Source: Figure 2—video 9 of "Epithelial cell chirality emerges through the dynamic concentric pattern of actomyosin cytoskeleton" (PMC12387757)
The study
The authors culture isolated Caco-2 cells, a human epithelial line from colorectal adenocarcinoma, sparsely on collagen-coated glass. They film movements inside the cells and use inhibitors and siRNAs to test which cytoskeletal components matter for them.

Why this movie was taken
It is part of a set testing the role of Myosin II. The cell was treated with siRNAs against the heavy chains of both Myosin IIA and Myosin IIB (RNAi effects were examined at 5 days). Left panel: differential interference contrast (DIC), the channel in which the authors follow nuclear motion by tracking nucleoli. Right panel: the same cell's Lifeact-RFP signal (red), which reports F-actin; for these spinning-disk movies, fluorescence is a maximum projection of 7 planes 0.5 µm apart. Images were taken every 15 min; the printed clock runs from 0 to 420 min. Scale bar 20 µm.

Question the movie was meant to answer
When Myosin IIA and IIB are depleted, how, if at all, do the nucleus and surrounding cytoplasm move over several hours, and how is F-actin arranged?

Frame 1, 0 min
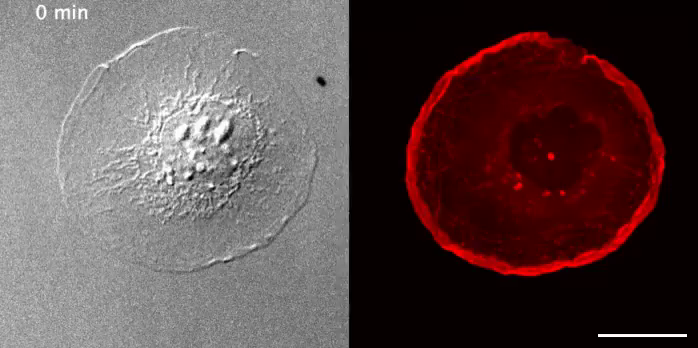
A single Caco-2 cell, with no neighbours to polarise against, has spread on collagen into a nearly round disc about 55–60 µm across. The nucleus and its organelles sit in the thick centre, surrounded by a thin lamella and an actin-rich edge. In other spread cells, actin polymerises at the edge and flows inward, while Myosin II bundles filaments into contractile arcs and stress fibres. Because actin filaments are helical and myosins and formins can twist them, such a network could in principle drive a handed swirl of the cell interior. Depleting Myosin IIA and IIB asks whether any such motion needs Myosin II contractility.

At the start, F-actin is concentrated in a broad, nearly continuous band at the cell margin, interrupted by a notch where the edge is probably folded or locally retracted. Lifeact shows only faint, fine filaments inside this band and no thick stress fibres, as expected if Myosin II bundling is weak, though the knockdown itself is not visible here. Bright puncta near the nucleus may be actin patches or vesicles. In DIC, several large nucleoli mark the nucleus, and thread-like organelles, probably mitochondria, radiate from around it. These are the landmarks for motion; one frame cannot show whether anything turns.

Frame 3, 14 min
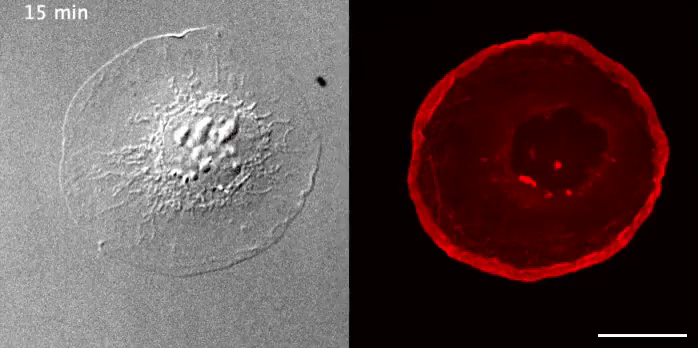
The cell repairs the break in its margin: where the actin band was interrupted at 0 min, Lifeact now forms a continuous rim and the edge bulges slightly outward. The notch was therefore a transient local retraction or fold. Refilling it within one 15-min interval suggests that actin assembly at the edge, probably Arp2/3-driven, stays active in this myosin-siRNA-treated cell, though lateral spreading of the neighbouring band could also contribute. No thick stress fibres have appeared inside the rim.

The nucleus shows no clear rotation yet. Its three largest nucleoli keep nearly the same arrangement, and the lobed, actin-poor nuclear region keeps its orientation. The thread-like organelles rearrange somewhat but still radiate outward, with no obvious common swirl. Next to the nucleus, neighbouring Lifeact spots are replaced by a short bar, perhaps by clustering or new assembly on vesicles. One 15-min step is too short to rule out slow turning.

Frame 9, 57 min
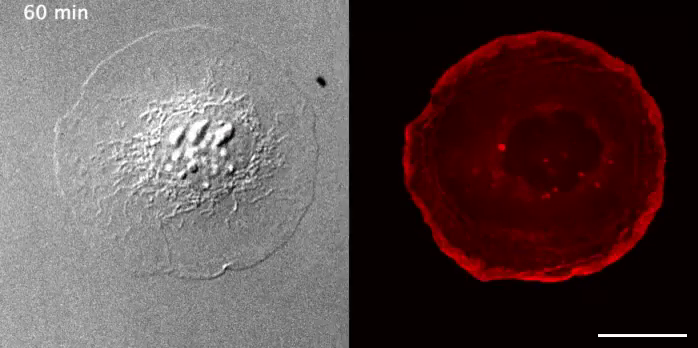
The cell remodels its margin over the hour while its interior shows no clear turning. By 60 min on the printed clock, the smooth actin band has become thinner and more uneven, with angular shoulders where short stretches of edge bulge beyond their neighbours, so protrusion and retraction are now locally out of step. Fine, edge-parallel Lifeact filaments become more evident inside the rim. They are probably remnants of edge actin carried inward or left behind, but 15-min sampling cannot follow that flow. No thick stress fibres form, consistent with weak Myosin II bundling.

The three large nucleoli keep nearly the same order and orientation; any tilt is only a few degrees, too small to call rotation. The perinuclear bar vanishes by 30 min, whereas one actin-rich spot beside the nucleus holds its place from 30 to 60 min, also arguing against a cytoplasmic swirl there. The probable mitochondria bend and reorganise, some running less radially, without a clear common direction.

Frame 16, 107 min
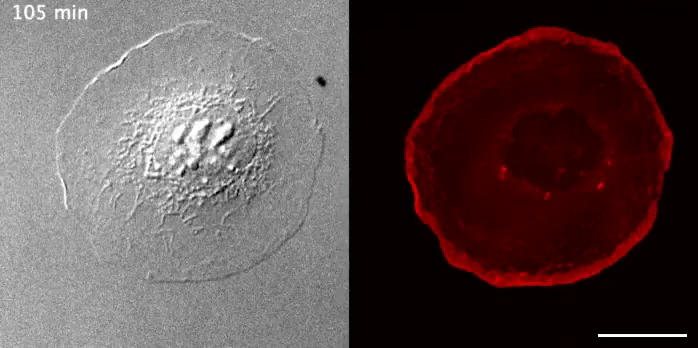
The cell keeps reshaping its margin while the nucleus stays in its original orientation. At 75 min a small notch opens in the actin rim and is filled again by 90 min, repeating the earlier break and repair. By 105 min the outline is more polygonal, with straighter stretches between local bulges and a thinner rim along one of them. Protrusion is probably stalling or retracting in some sectors while actin assembly continues in others.

The fine edge-parallel filaments inside the rim become fainter instead of building into thick arcs or stress fibres. Disassembly with little Myosin II bundling would explain this, although bleaching could contribute.

The three large nucleoli keep their order and tilt. An actin-rich spot beside the nucleus barely moves from 60 to 105 min, and spots on one flank shift back and forth without a shared circular direction. The probable mitochondria draw in on one side and extend on another, which suggests local transport rather than a swirl.

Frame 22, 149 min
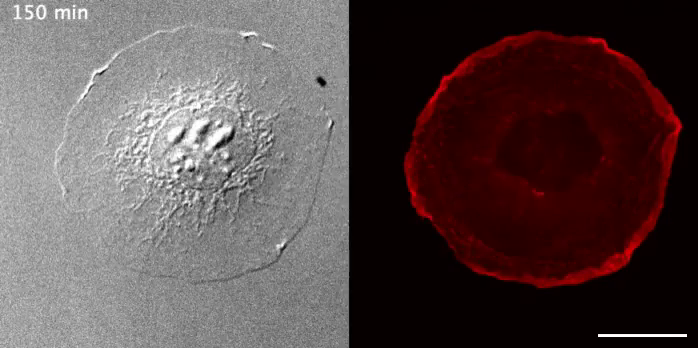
The cell continues to remodel its edge locally, without turning its interior appreciably. One sector advances by about 3 µm into a pointed corner by 150 min, with fine Lifeact filaments running along the edge just inside it. Actin-driven protrusion held by a local adhesion could produce this shape, though adhesions are not labelled. A notch elsewhere in the rim at 120 min is filled by 135 min, the third such repair.

Fine filaments become visible across the lamella and around the nucleus at 135 min, some of them short and radial, then mostly fade by 150 min. The actin-poor nuclear outline blurs and sharpens again over the same period, so a focal shift may explain much of this. Their return means bleaching alone cannot account for the earlier fading. None becomes a thick bundle, consistent with reduced Myosin II.

The three large nucleoli keep their order, but a slow clockwise tilt is adding up: about 5–12° since 0 min. Two perinuclear actin spots disappear in turn while another stays nearly in place and lengthens into a short bar: local turnover, not circulation. The probable mitochondria still radiate without a strong common swirl.

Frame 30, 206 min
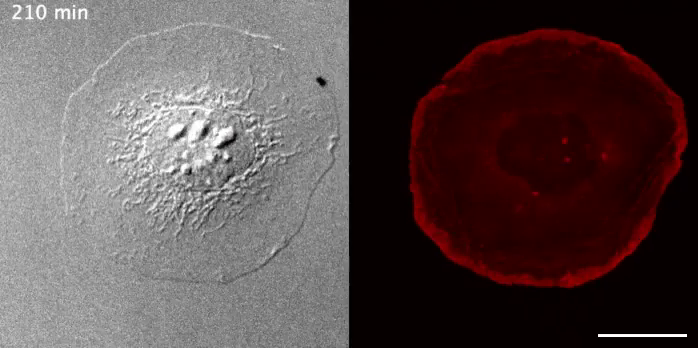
The cell turns its pointed corner into a broader protrusion while its nucleus tilts slowly clockwise. The corner broadens by 165 min, a cleft opens beside it at 180 min, and by 195 min a rounded lobe bulges past the adjoining edge before smoothing into a blunt shoulder. Local actin assembly probably drives this, with unequal retraction or folding making the cleft. Fine Lifeact filaments persist along the straight flank below without thickening, as expected with little Myosin II bundling.

Bright Lifeact spots appear at the nuclear margin by 180 min; a similar pair lies over the nucleus at 195 min and is farther apart at 210 min. If these are the same spots, they travelled several micrometres across the nuclear region, perhaps as actin-coated vesicles above or below it.

The three large nucleoli keep their order and tilt another 4–7°, bringing the nucleus to roughly 10–20° clockwise of its 0-min orientation. The innermost ring of organelles seems to shift by a similar small angle, so nucleus and nearby cytoplasm probably move together, but only at a few degrees per hour. A spot at the nuclear margin stays nearly fixed and the probable mitochondria spread to opposite sides of the nucleus, so there is no brisk circulation.

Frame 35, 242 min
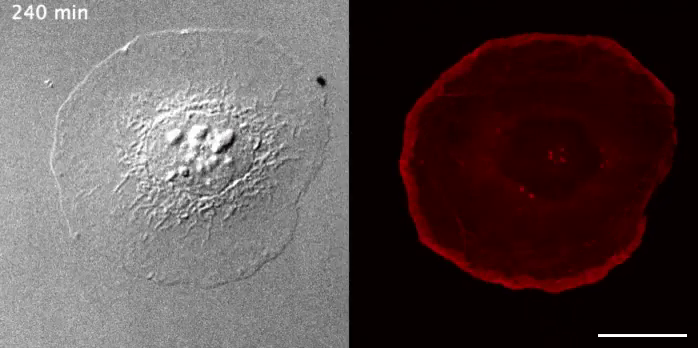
The cell now remodels its edge in opposite directions: the flank that had bulged outward pulls back by about 2 µm, while the opposite margin advances by a similar distance. Most of this happens between 225 and 240 min and leaves a concave notch where two rim sectors meet. Protrusion has probably lost its support on one side, through weaker actin assembly or adhesion, while assembly continues on the other. The fine edge-parallel filaments along the retracting flank, still visible at 225 min, largely fade by 240 min instead of thickening, so this edge withdraws without building an obvious contractile bundle.

The nucleus stays nearly in place, and its three large nucleoli keep their order with only a few degrees of tilt. Two Lifeact spots over the nucleus become three, then a tight cluster near its centre, while a spot at its margin becomes a pair. Converging vesicles or new assembly could explain this; a shared circulation does not. The probable mitochondria still radiate around the nucleus.

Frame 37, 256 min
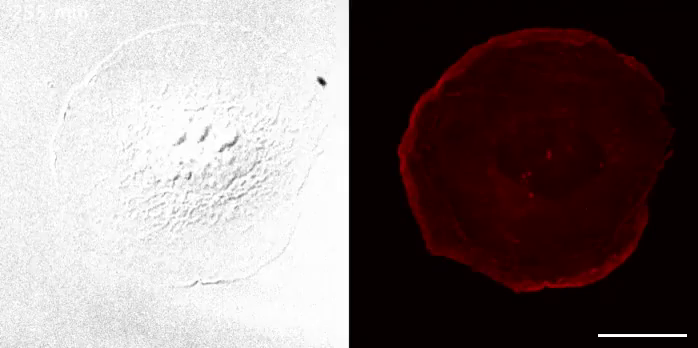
The cell continues its patchwork edge remodelling without turning its interior. The corner on the recently retracted flank is blunted by about 2 µm, and the rim there becomes fainter and ragged, with short pointed projections. These could be retraction fibres left at adhesions or small actin spikes. The rim's Lifeact signal drops by about a fifth around the whole cell in this frame, together with the overexposed DIC, so only the ragged shape, not all of the fading, is a local change. Over the same interval, the lower margin straightens between two corners and gains a small cleft, visible in both channels, while the top edge moves out by about 1 µm. Edge assembly and withdrawal thus remain locally uncoupled, and the concave notch persists rather than refilling within 15 min like earlier ones. No thick actin bundles accompany the retraction.

The dark flanks of the three large nucleoli keep their order and their tilt of the previous frame, so the nucleus has not rotated in this interval. The apparent alignment of the mitochondria is unreliable in the overexposed DIC. The Lifeact cluster over the nucleus shrinks to a short bar, while the pair at its margin becomes a loose group, consistent with continued local turnover or vesicle movement.

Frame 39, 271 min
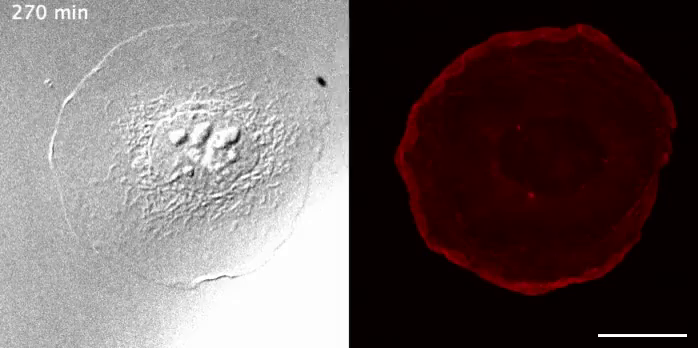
The cell refills the concave notch that had persisted on its recently retracted flank: the rim there advances by about 1.5–2 µm into a smooth curve, with fine Lifeact filaments lying just inside it. The ragged projections above gather into a blunt lobe with a small step beneath. Actin assembly has probably resumed in this sector, so the retraction was a reversible local stall, although lateral spreading of the neighbouring rim could contribute. The lower margin also rounds out, and its actin cleft closes. Faint edge-parallel filaments appear inside the top margin, but no thick bundles form.

With DIC contrast restored, the three large nucleoli keep their order and, within a few degrees, the tilt they had at 240 min, inside a visible nuclear outline. Several small granules that had been spread below them, over or within the nucleus, now form a clump next to the nucleolus at one end of the row. Because they moved relative to the nucleoli, they are more likely vesicles on the nuclear surface than part of a rigid nucleus, though small nucleoli coalescing would look similar. The Lifeact bar over the nucleus and most of the nearby group vanish, one spot stays in place, and another appears at the opposite nuclear margin. That favours local rearrangement over circulation.

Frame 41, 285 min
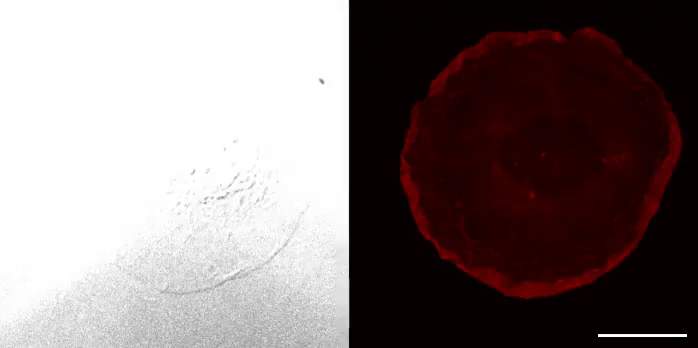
The cell completes the recovery of its once-retracted flank: the blunt lobe and step there merge into a smooth bulge, about 1–2 µm farther out and backed by a broader, brighter Lifeact band. Renewed actin assembly, probably Arp2/3-driven, would explain this, although folding of the edge could also thicken the signal. Elsewhere the margin loses ground: the top edge pulls in by about 1 µm and splits at a new cleft, the opposite flank's corner is blunted, and a step opens above it. The edge is still advancing and withdrawing sector by sector. The faint filaments inside the top rim largely fade without forming bundles.

Overexposed DIC hides most of the nucleoli, so this interval cannot test for nuclear rotation by itself. In Lifeact, one spot beside the nucleus stays in place, while the one on its upper margin disappears, another appears over its centre, and a short streaky patch forms beside it. These mixed changes fit local actin turnover or vesicle movement better than circulation.

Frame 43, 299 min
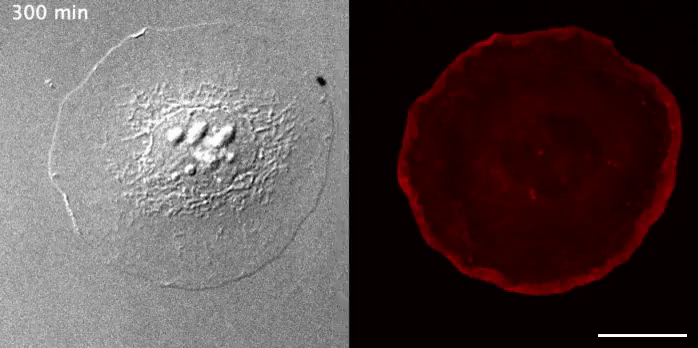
The cell closes the cleft in its top margin within this 15-min interval, so a continuous actin rim again crosses the gap, and the step above the opposite flank's corner smooths out. This is another quick break and repair, and local actin assembly probably drives it, although unfolding of a ruffled edge would look similar. The recovered flank keeps its outward curve, but a shallow dip forms just above it, so neighbouring sectors still behave independently. Lifeact shows no thick bundles inside the rim.

With DIC contrast back, the three large nucleoli keep their order and still sit about 10–15° clockwise of their 0-min orientation, close to where they were at 210–240 min. The nucleus has therefore made one small, slow tilt in five hours and then stopped, rather than turning steadily. The clump of granules stays below the nucleolus at the end of the row. Long, probably mitochondrial threads run along the nuclear border while others still point outward, with no strong common swirl. The actin spots over and beside the nucleus hardly move. One lengthens into a short bar and the streaky patch shrinks to a spot, again indicating local turnover rather than circulation.

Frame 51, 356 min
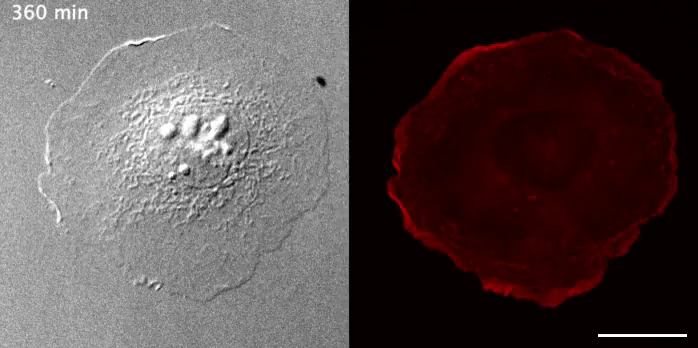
The cell's margin shifts from mostly local breaks and repairs to more widespread irregular protrusion and withdrawal. Between 300 and 330 min the smooth actin band thins and gains corners and a step. By 345 min one sector has pulled back about 2 µm and lost its band, with only scattered Lifeact puncta just inside, perhaps fragments of the collapsed rim or actin at old adhesions. By 360 min a thinner rim has refilled it, backed by fine edge-parallel filaments, while a neighbouring ragged lobe has advanced about 3 µm. Actin assembly is therefore still active but less coordinated around the edge.

Inside the rim, Lifeact haze and a few thin straight filaments appear at 330–345 min, including one about 12 µm long that runs radially from near the nucleus to the margin, and are gone by 360 min. The nuclear outline blurs at the same time, so a focal shift may reveal them. None thickens into a bundle.

The nucleus shifts about 2 µm and swings back by roughly 7–12° counterclockwise, mostly by 345 min, undoing most of its earlier clockwise tilt while the nucleoli keep their order. It rocks; it does not rotate steadily. The probable mitochondria spread outward without a strong common swirl. The actin spot over the nucleus disappears, but one beside it stays nearly in place, briefly appearing as a pair.

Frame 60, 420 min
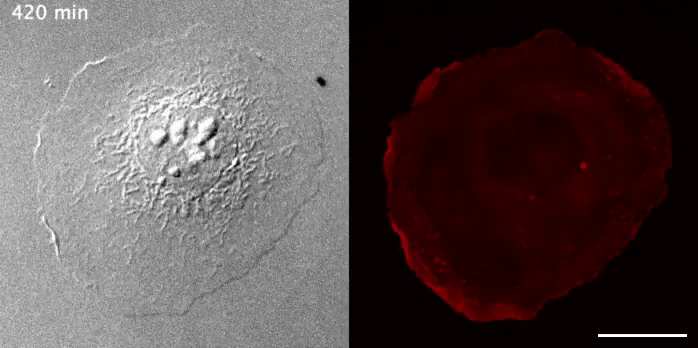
The cell shifts bodily toward its lower left, advancing its lower lamella while its upper-right margin withdraws, and its nucleus moves the same general way without turning. The lower-left margin smooths by 375 min and opens a notch by 390 min. A broad, ragged Lifeact band has filled it by 405 min, and a smooth bulge 6–9 µm beyond the 360-min edge remains at 420 min. This is the largest local advance noted so far, probably driven by actin assembly on new adhesions; the puncta inside it may be leftover actin. The upper-right rim retreats in steps, reaching about 6 µm at 405 min as it loses its band, then regains about half by 420 min. The cell's centre thereby moves about 4 µm, so opposite edges now work together as in the start of a migration, although one hour is too short to call it sustained. No thick bundles form.

The nucleus moves about 3 µm toward the left flank, mostly between 375 and 390 min. Its nucleoli keep their order and tilt only about 5–7°, ending within about 8° of their orientation at 0 min, while an actin spot below the nucleus barely moves. The probable mitochondria show no common swirl. Over seven hours this cell therefore shows active edge remodelling and a slow rocking of the nucleus, without sustained rotation. That fits a Myosin II requirement for rotation, but comparison with control cells is needed to show it.

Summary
An isolated epithelial cell spreads by assembling actin at its edge, and Myosin II normally helps bundle and contract that network; in another human line, knocking out Myosin IIA removes most stress fibres (PMC8391736). In this cell, treated with siRNAs against Myosin IIA and IIB, F-actin stays mostly in a marginal band, with faint, mainly edge-parallel filaments inside and no thick stress fibres. The edge stays active: the notch at 0 min is refilled by 15 min, and similar breaks close at 90, 135 and 300 min. From 225–240 min one flank retracts by about 2 µm, then recovers by 270–285 min. After 300 min the rim becomes thinner, patchier and more angular. By 420 min the lower-left lamella has advanced 6–9 µm while the upper-right edge has withdrawn.

The nucleus rocks slowly: it tilts roughly 10–20° clockwise by 195–225 min, holds, then swings back after 300 min to within about 8° of its start. It also moves sideways about 5 µm, mostly late. The innermost organelles seem to rock with it. Perinuclear actin spots come and go, and granules beside the nucleoli clump by 270 min: local rearrangement rather than circulation.

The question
The movie answers clearly for this cell: neither nucleus nor surrounding cytoplasm rotates persistently over seven hours. The three large nucleoli keep their order throughout (0, 105, 240, 420 min); their small clockwise tilt amounts to a few degrees per hour and reverses. F-actin forms a peripheral band that later becomes discontinuous, without thick radial fibres or arcs. Thin filaments, some radial, show across the interior at 135 and 330–345 min, perhaps because focus shifts. Overexposed DIC at 285 min cannot test rotation, but 300 min fills that gap.

Whether Myosin II is required is answered only partly. In the same study's movies, an untreated cell turns clockwise by about 590° in 420 min, with straight actin bundles inside its rim, and a blebbistatin-treated cell turns about 75° in three hours and then nearly stops. This cell's failure to rotate is therefore a real contrast, but each condition is one cell, and nothing here shows knockdown level or rescue. A peripheral ring of actin alone is not diagnostic, because many epithelial cells on small adhesive islands keep a circular pattern (PMC6432717). Sampling at 15 min could also miss brief or fast flows.

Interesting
1. The cell keeps spreading, from about 60 × 56 µm at 0 min to 65 × 66 µm at 420 min, a 25% gain in area. The study's untreated cell also enlarges, by roughly half or more, so this growth need not come from lost contractility; in U2OS cells, Myosin II knockouts do not change spread area (PMC8391736). The growth is clear, the cause uncertain. Compare spread area in many control, knockdown and rescued cells.

2. The rim repeatedly opens and reseals, usually within about 15 min, then becomes patchy late. Without strong contractile coupling, edge sectors may act independently. I am confident of the break-and-repair events but not of their cause; folding could mimic some, and bleaching exaggerates the dimming. Film every few seconds with a membrane marker and an Arp2/3 reporter, then inhibit Arp2/3.

3. The nucleus rocks clockwise and back, and slides without completing a turn. The rocking could be a weak residue of the rotation drive left by incomplete knockdown, or passive jostling as the edge changes shape. The late slide partly follows the cell, whose centre also shifts about 4 µm in the last hour, so it need not be independent nuclear transport. The movements are clear, their causes are not. Track nuclear angle and position against cell centre in many knockdown cells, with knockdown level measured, and with and without disruption of nucleus–cytoskeleton (LINC) links.

